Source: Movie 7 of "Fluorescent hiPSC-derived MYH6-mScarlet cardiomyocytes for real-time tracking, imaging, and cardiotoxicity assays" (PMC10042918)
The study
The authors used CRISPR-Cas9 to knock the red fluorescent protein mScarlet into the cardiac myosin gene MYH6 of a human induced pluripotent stem cell line (clone D103-4). Cardiomyocytes made from this line fluoresce without staining, and the authors test them as a live-imaging tool for differentiation, biomaterials and drug testing.

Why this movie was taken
It is one of a set of time-lapses in which the reporter cardiomyocytes are exposed to one of five drugs or to vehicle (a separate movie). Here the drug is amiodarone, a class III anti-arrhythmic, at 60 µM (printed in the frames). Red is mScarlet made from the MYH6 locus, so it marks cardiomyocytes; a 2A peptide separates it from the myosin, but cleavage is incomplete, so part of it stays fused to MYH6. Single panel, live fluorescence imaging, apparently of 2D culture. The printed clock runs from 0 to 120 hours; the frame interval is not stated. No scale bar is seen in the frames supplied.

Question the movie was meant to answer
Do the shape, number, contacts and red fluorescence of the cardiomyocytes change during amiodarone exposure, and if so, when and how?

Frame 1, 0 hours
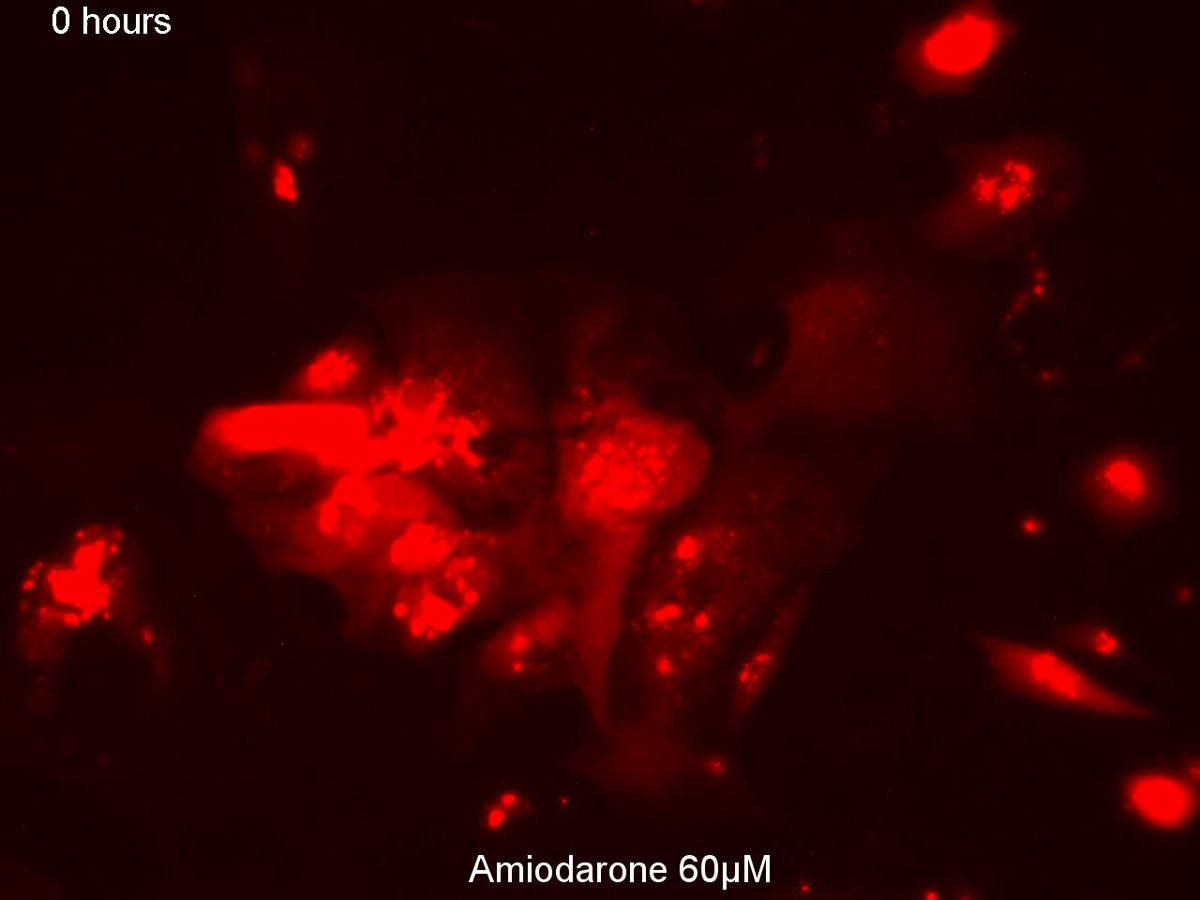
These are human iPSC-derived cardiomyocytes, which normally couple through junctions and contract when an action potential admits calcium and myosin pulls on actin. Because mScarlet is made from the MYH6 locus, its level reports production of alpha-myosin heavy chain and its retention in the cell; non-cardiac neighbours would be invisible. Amiodarone blocks potassium, sodium and calcium channels. As a cationic amphiphilic drug, it is also known to accumulate in lysosomes, cause phospholipidosis and impair mitochondria. At 60 µM, well above usual therapeutic plasma levels, the experiment probes whether cardiomyocytes keep their shape, contacts and reporter, or die.

At 0 hours the cardiomyocytes are still spread and attached. A central island of broad, thin cells touches or overlaps, while spindle-shaped and compact, rounder cells lie apart around it. Reporter content varies widely between cells, perhaps reflecting differences in maturity or cell thickness; the brightest cells are saturated, so further gains there would be hidden. Many cells combine diffuse cytoplasmic mScarlet with bright clumps and granules, probably reporter held in lysosomes or aggregates, since mScarlet could persist there. These granules, and a few small isolated fragments, are present at the outset, so they cannot simply be credited to the drug later. Sarcomeres are not resolved, and one frame cannot show beating.

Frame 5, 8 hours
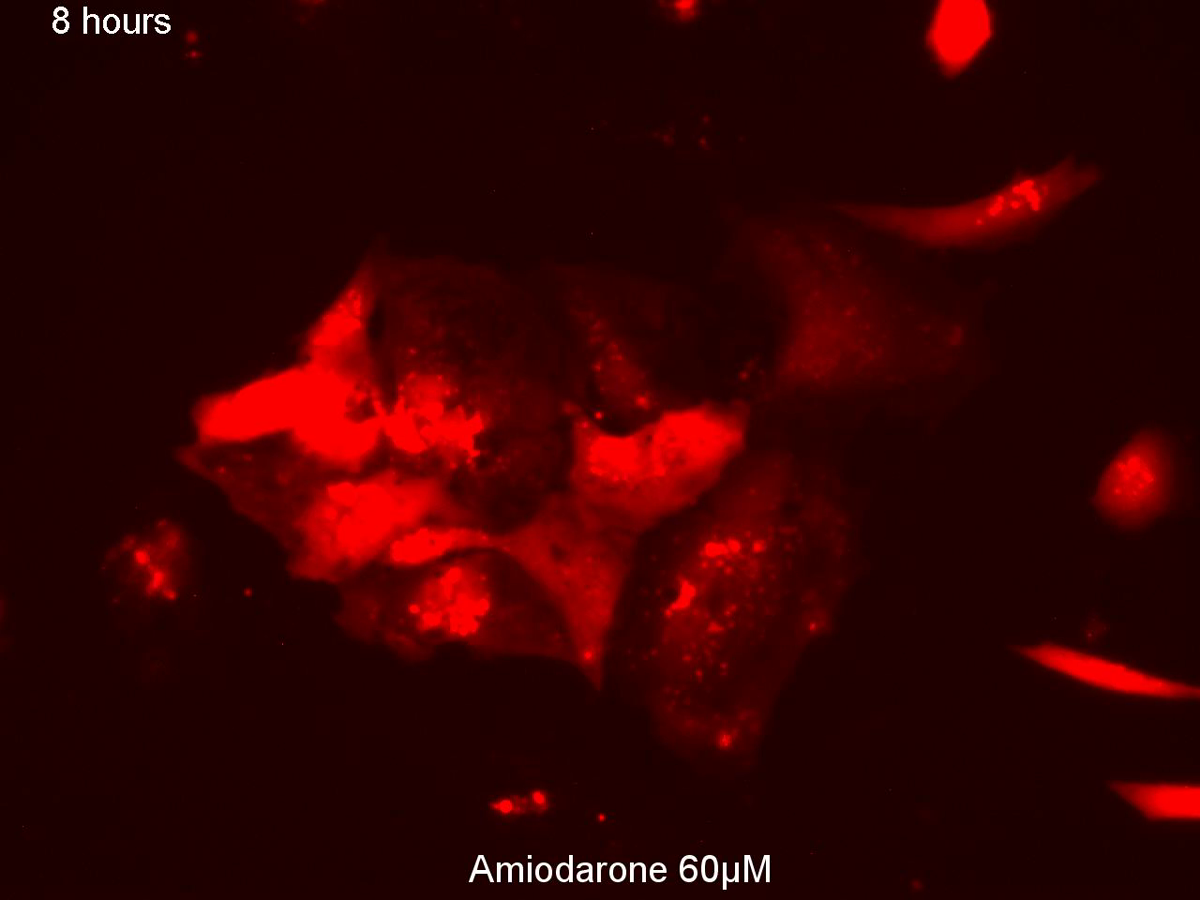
Most cardiomyocytes are alive enough to reshape themselves over these eight hours, pulling into tauter, more polarised forms, but a few at the island's fringe are already lost. The lone cell beside the island's upper flank draws out from a broad shape into a spindle, and compact outliers elongate too, while the island's outer edges become concave and sharply cornered. Such arcs usually form when actomyosin tension pulls between a few firm adhesions. The island stays joined, but its faint lower margin withdraws by 4 hours. Vehicle-treated cells also narrow and change shape in these hours, so this remodelling need not be a drug effect.

The losses come between 4 and 8 hours. A dim, isolated cell with a few bright granules disappears, and the large granule-rich cell on the same side is reduced to a small, dim cluster nearer the island, probably its collapsed remains. A thin spindle lying against the island's lower granule-rich cell also goes, though it could have withdrawn beneath it. Inside that lower cell a few large clumps give way to many scattered granules, probably redistributed lysosomes or aggregates. The remaining cells keep their mScarlet, so gross membrane rupture is unlikely for them so far.

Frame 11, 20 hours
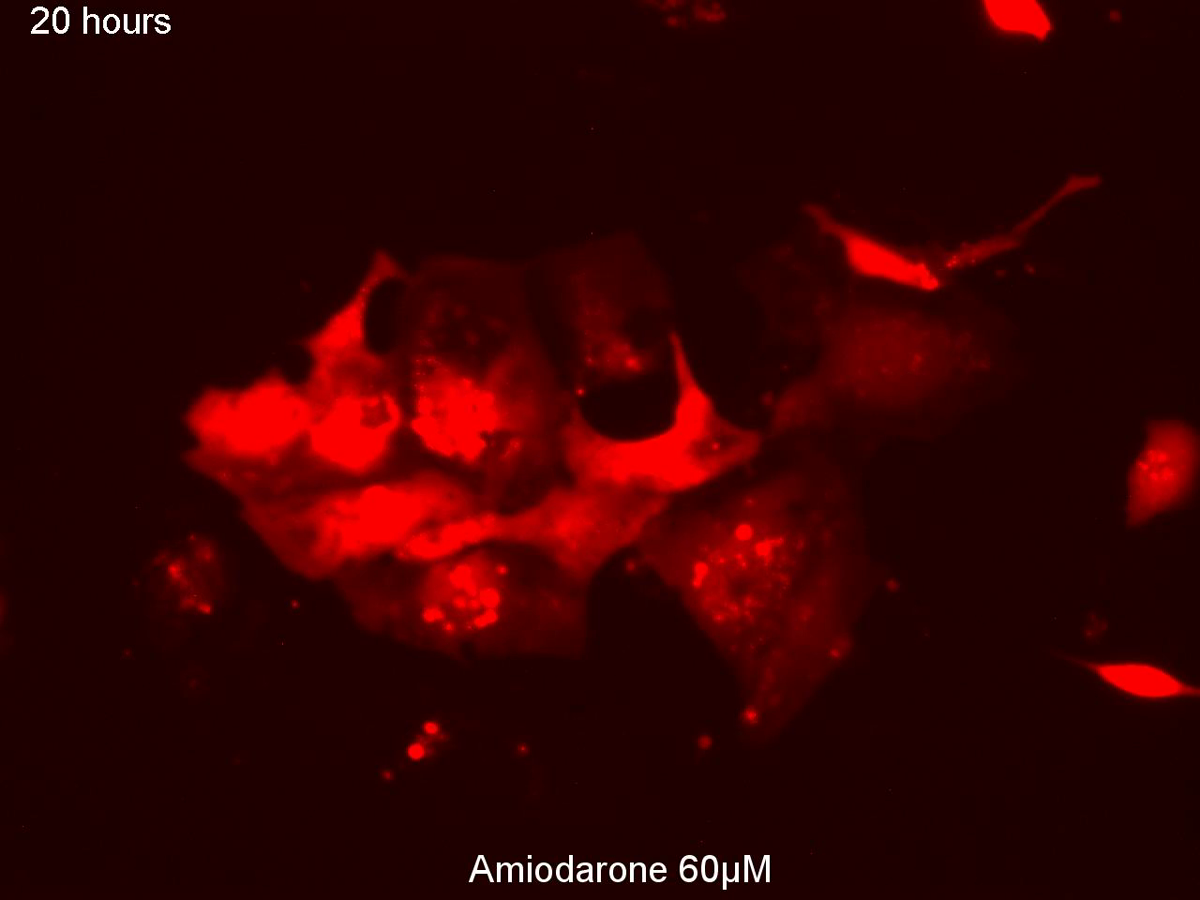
The cardiomyocytes are now losing spread area and some contact with one another while staying attached and keeping their mScarlet, so this looks like contraction and remodelling, not mass death. Between 12 and 16 hours the island's triangular cell pulls in its pointed lower end, opening a cleft between its two neighbours. The bright cell above it thins into a crescent with a slender arm around a dark space, which could be bare substrate or an unlabelled cell. By 16 hours the lone spindle has gathered its body at one end, trailing a thin process; its brightening probably reflects thickening more than new MYH6 expression. Actomyosin tension outlasting weakened adhesion would explain this, but so would ordinary migration and compaction: vehicle-treated cells give up a similar share of their spread area over the first day.

In the lower granule-rich cell, scattered grains gather around a dark centre, probably the nucleus, and some become round globules by 20 hours. Perinuclear, swollen lysosomes would fit amiodarone loading, but vehicle cells also gather granules into large clumps, so this pattern is not specific to the drug and aggregated reporter remains possible.

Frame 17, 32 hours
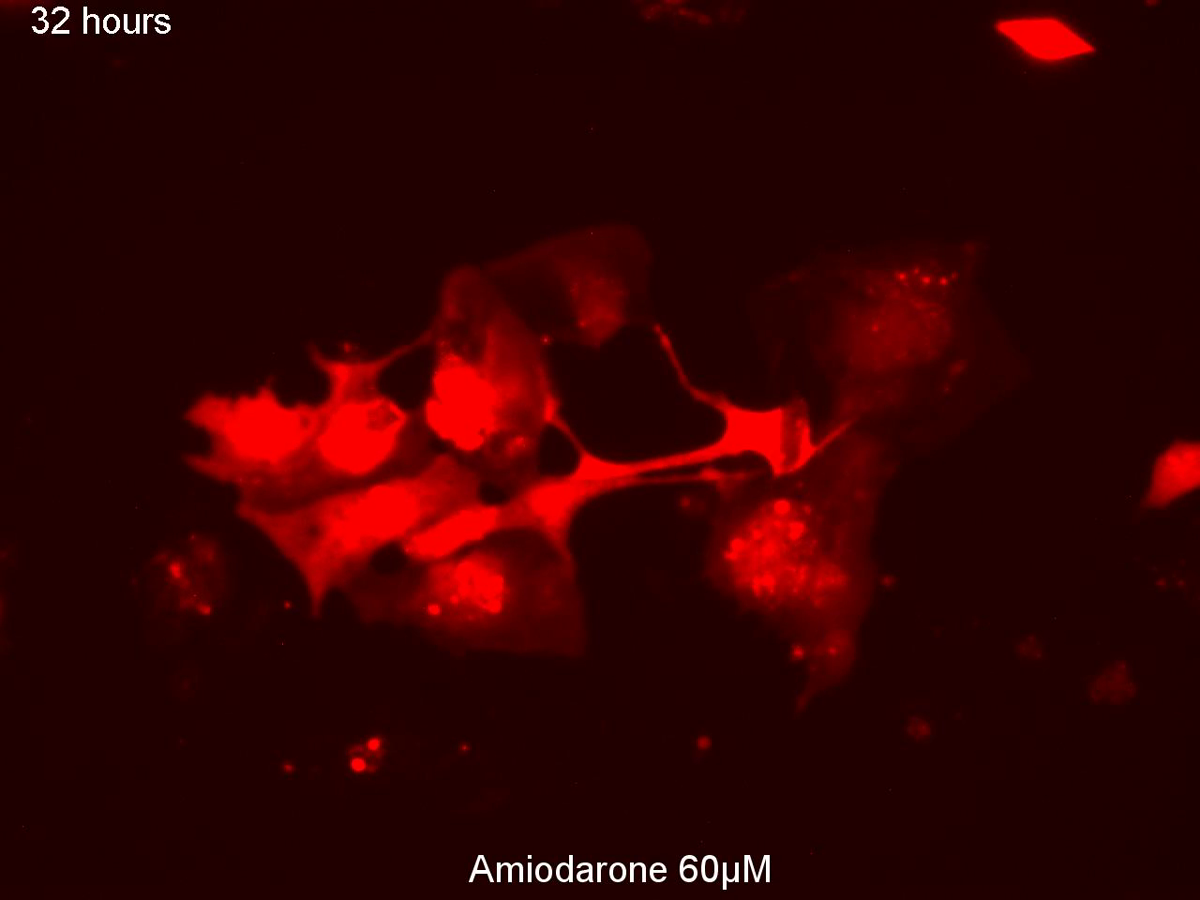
The culture now loses more whole cardiomyocytes, again isolated ones, while the connected cells keep their mScarlet and contract further. The lone spindle above the island vanishes between 20 and 24 hours, leaving a row of granules on its dim neighbour, probably its debris. The compact spindle at the far side shortens by 24 hours, becomes a blurred, dim round body by 28 and leaves only faint remnants by 32. That sequence suggests rounding and lifting off, though leakage of reporter from a dying cell could contribute; the abrupt first loss could be detachment or rupture. Two other lone cells persist, so isolation alone does not decide fate.

Within the island, the crescent cell's body shifts outward and its middle thins into a taut bridge as the gaps widen. The lower granule-rich cell draws in the edge that faced the triangular cell; its crowded granules and brighter centre probably reflect thickening. Failing adhesions under continuing actomyosin tension remain the likeliest explanation, and electrical coupling has probably narrowed to these strands.

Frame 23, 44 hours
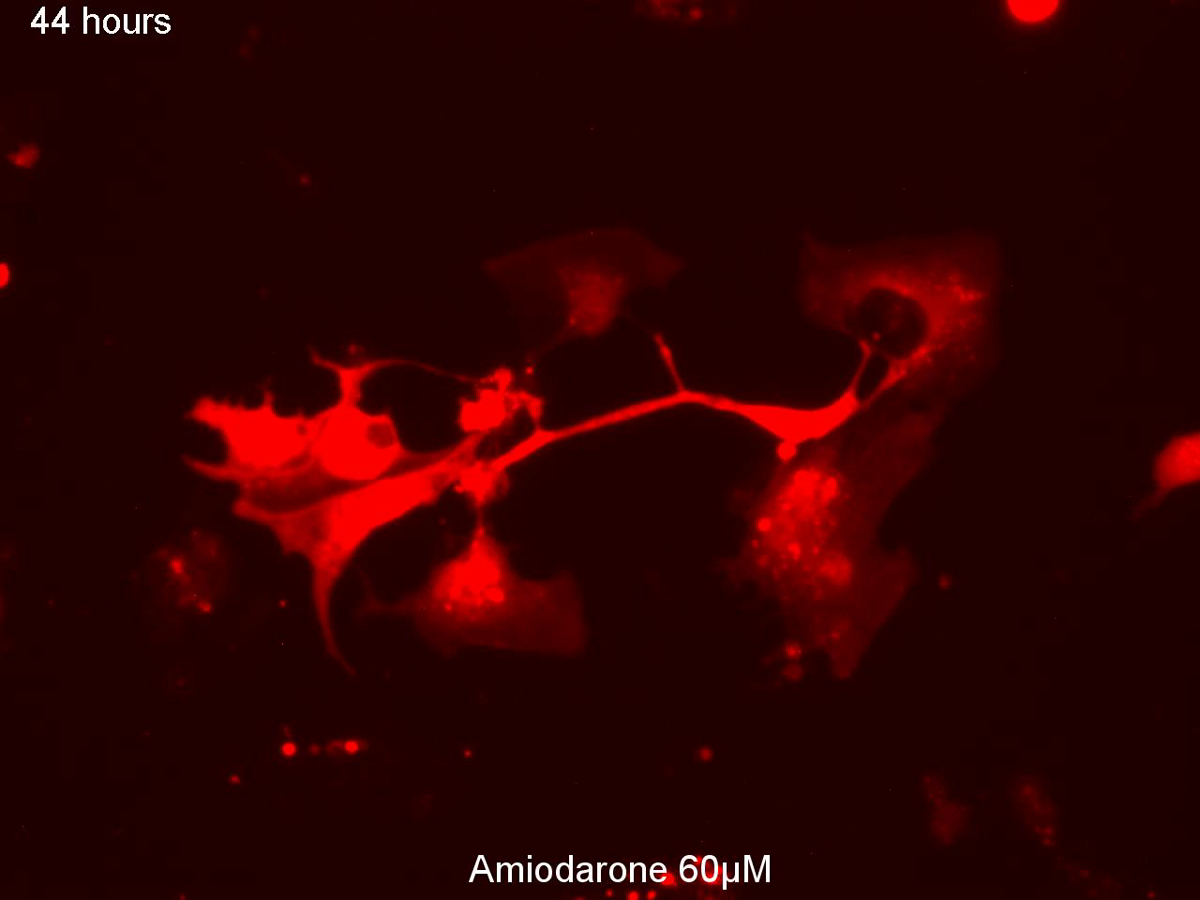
Cell death now reaches the connected island, where two cardiomyocytes at its centre collapse while their neighbours hold on. Little changes before 36 hours. By 40 hours the large cell with the bright core has parted from its dim upper neighbour, and the elongated cell below it has gathered into a compact mass. By 44 hours both are knobbly remnants, the first having lost its spread cytoplasm within four hours. Shrinkage into bright fragments resembles apoptosis, but without a nuclear, caspase or membrane marker, rupture or tearing remains possible.

The surviving network still bears tension: the crescent cell's bridge pulls straight, then kinks toward its shortening upper arm. The lower dim cell hangs on by a thread, and a round opening appears in the cell at the bridge's far end. The lone diamond-shaped cell, earlier an apparent survivor, rounds up progressively, probably losing adhesion. The bright pair on the opposite flank barely changes and the granule-rich cell keeps its mScarlet, so susceptibility varies from cell to cell.

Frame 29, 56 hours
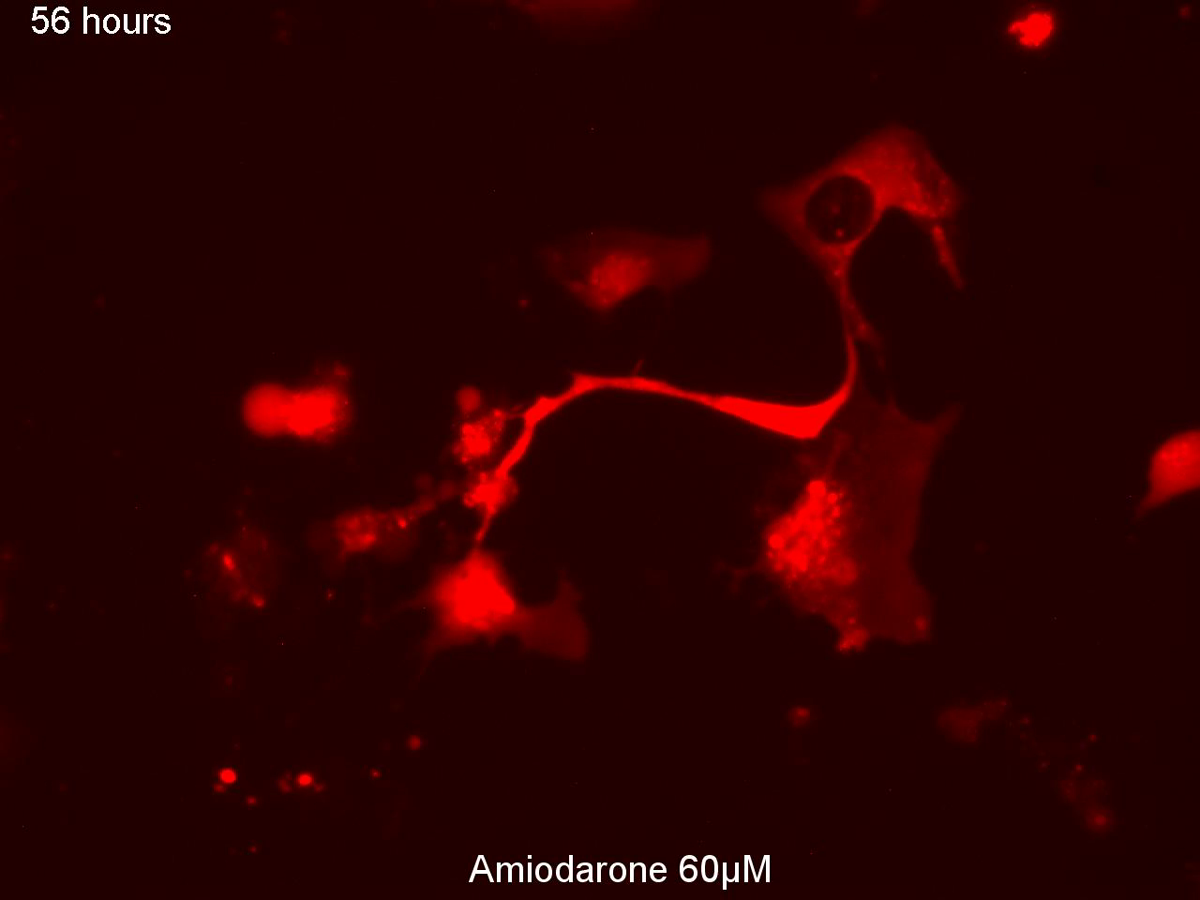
The apparent resistance of the bright pair proves to be only a delay: death now sweeps their end of the island, one step at a time. Both cells are still spread at 48 hours, but by 52 their spikes and outlines have given way to one compact body, which is two-lobed, blurred and dimmer by 56. Lost adhesion followed by lifting or reporter leakage would explain this. The elongated cell beneath keeps its long tail at 52 hours, then is reduced to granular debris by 56, losing diffuse mScarlet but not the clumps. That suggests membrane failure, though no marker confirms it. Away from the island the lone diamond-shaped cell completes its course: a blurred ball at 52 hours, it is a small crumpled fragment by 56.

The bridge cell survives, but its upper arm thins to a faint strand as the dim neighbour shrinks away. At its far end, the cell contracts away from the granule-rich cell and its pale companion, drawing their contact into a strand. Its round "opening" travels with it inside a closed rim, so it is more likely a large vacuole, the reporter-excluding nucleus or an engulfed body than a tear. Vehicle cells show dark round voids too, so it is not a specific sign of the drug.

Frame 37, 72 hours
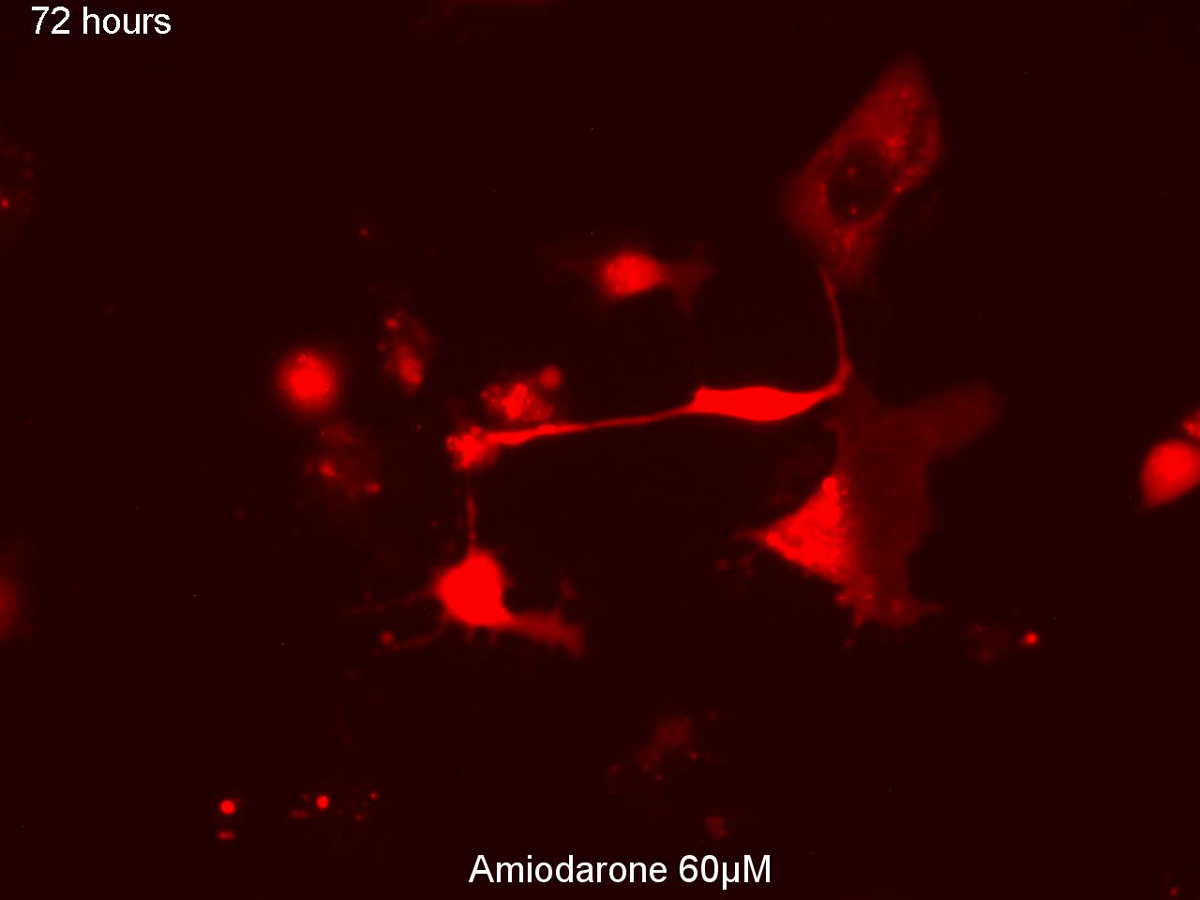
Among the connected survivors, death pauses and mechanical remodelling takes over: I see no attached member of the network collapse over these 16 hours, so the loss comes in waves. The bridge cell remains contractile or at least elastic. Its arched arm sags into a kink between 60 and 64 hours, probably as an anchorage gives way, and is straight again by 68. A faint strand still joins it to the dim upper neighbour. This neighbour gathers into a compact body from 64 hours, and the lower bright cell also rounds up, leaving fine processes that resemble retraction fibres.

Not every cell is withdrawing. The cell with the round void pulls in its side arm and stretches outward, dimming probably as it thins, and the pale cell beside the granule-rich one extends a lobe, suggesting its cytoskeleton still works. Meanwhile, earlier remains round up, drift and come loose; the crumpled diamond cell is gone by 60 hours.

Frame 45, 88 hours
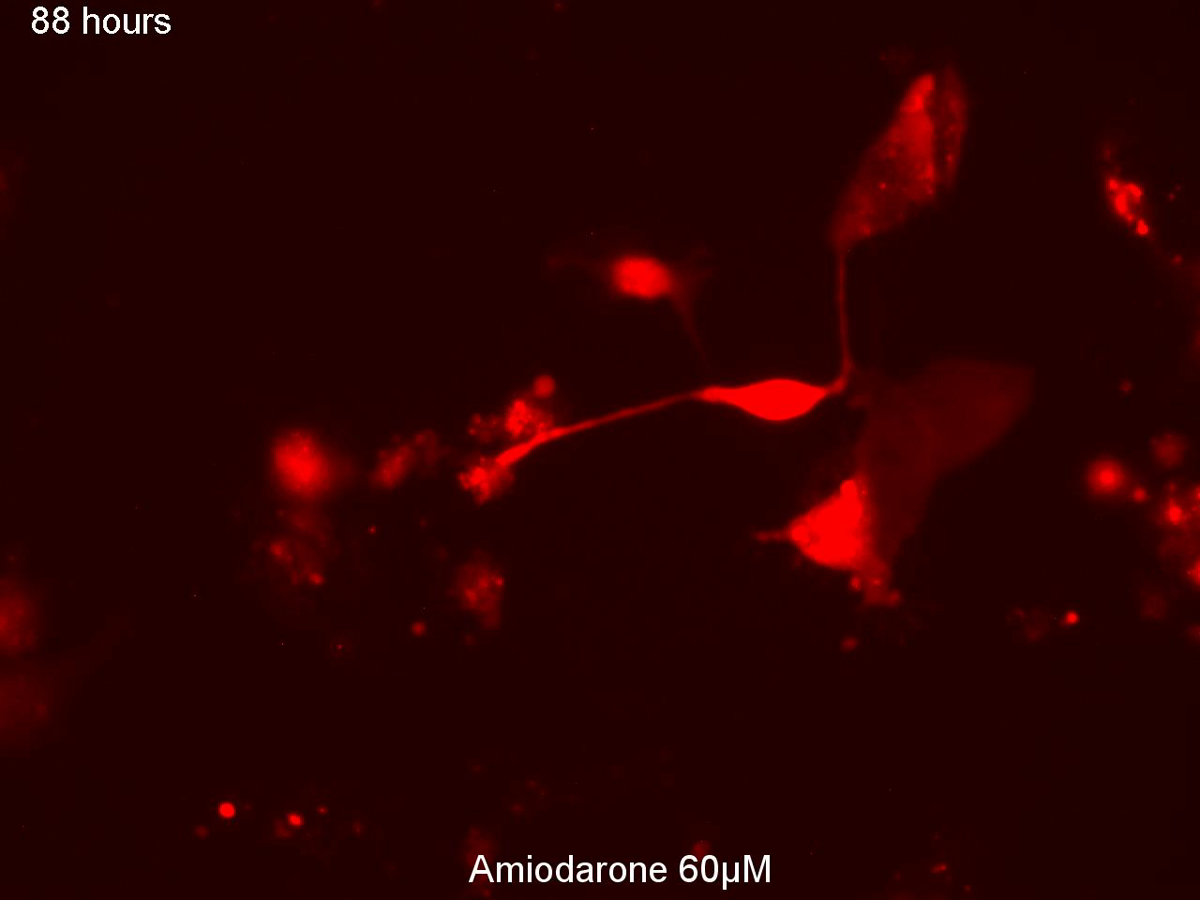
Death resumes, taking the lower bright cardiomyocyte, which had already rounded onto its retraction fibres. Between 72 and 76 hours it loses nearly all its diffuse mScarlet, its processes and its thread to the bridge cell, leaving a dim, granular remnant in place that then barely changes. Soluble reporter lost while clumps remain suggests membrane failure more than simple detachment, though no marker confirms it. A lone cell at the culture's far edge, present since the start and outliving the island's core without visible neighbours, follows. It has become a smooth ball on a short tail by 84 hours, beside a blurred loose body, and by 88 only smaller blurred fragments lie there. Rupture is probable, although loose bodies also drift through.

The survivors keep contracting. The bridge cell's body becomes more fusiform but stays anchored at both ends. The cell above it narrows, and its round void disappears by 80 hours, perhaps a vacuole collapsing or a nucleus covered by thickened cytoplasm. The granule-rich cell compacts, while its pale neighbour withdraws its lower margin and broadens its outer lobe, so some capacity to remodel persists.

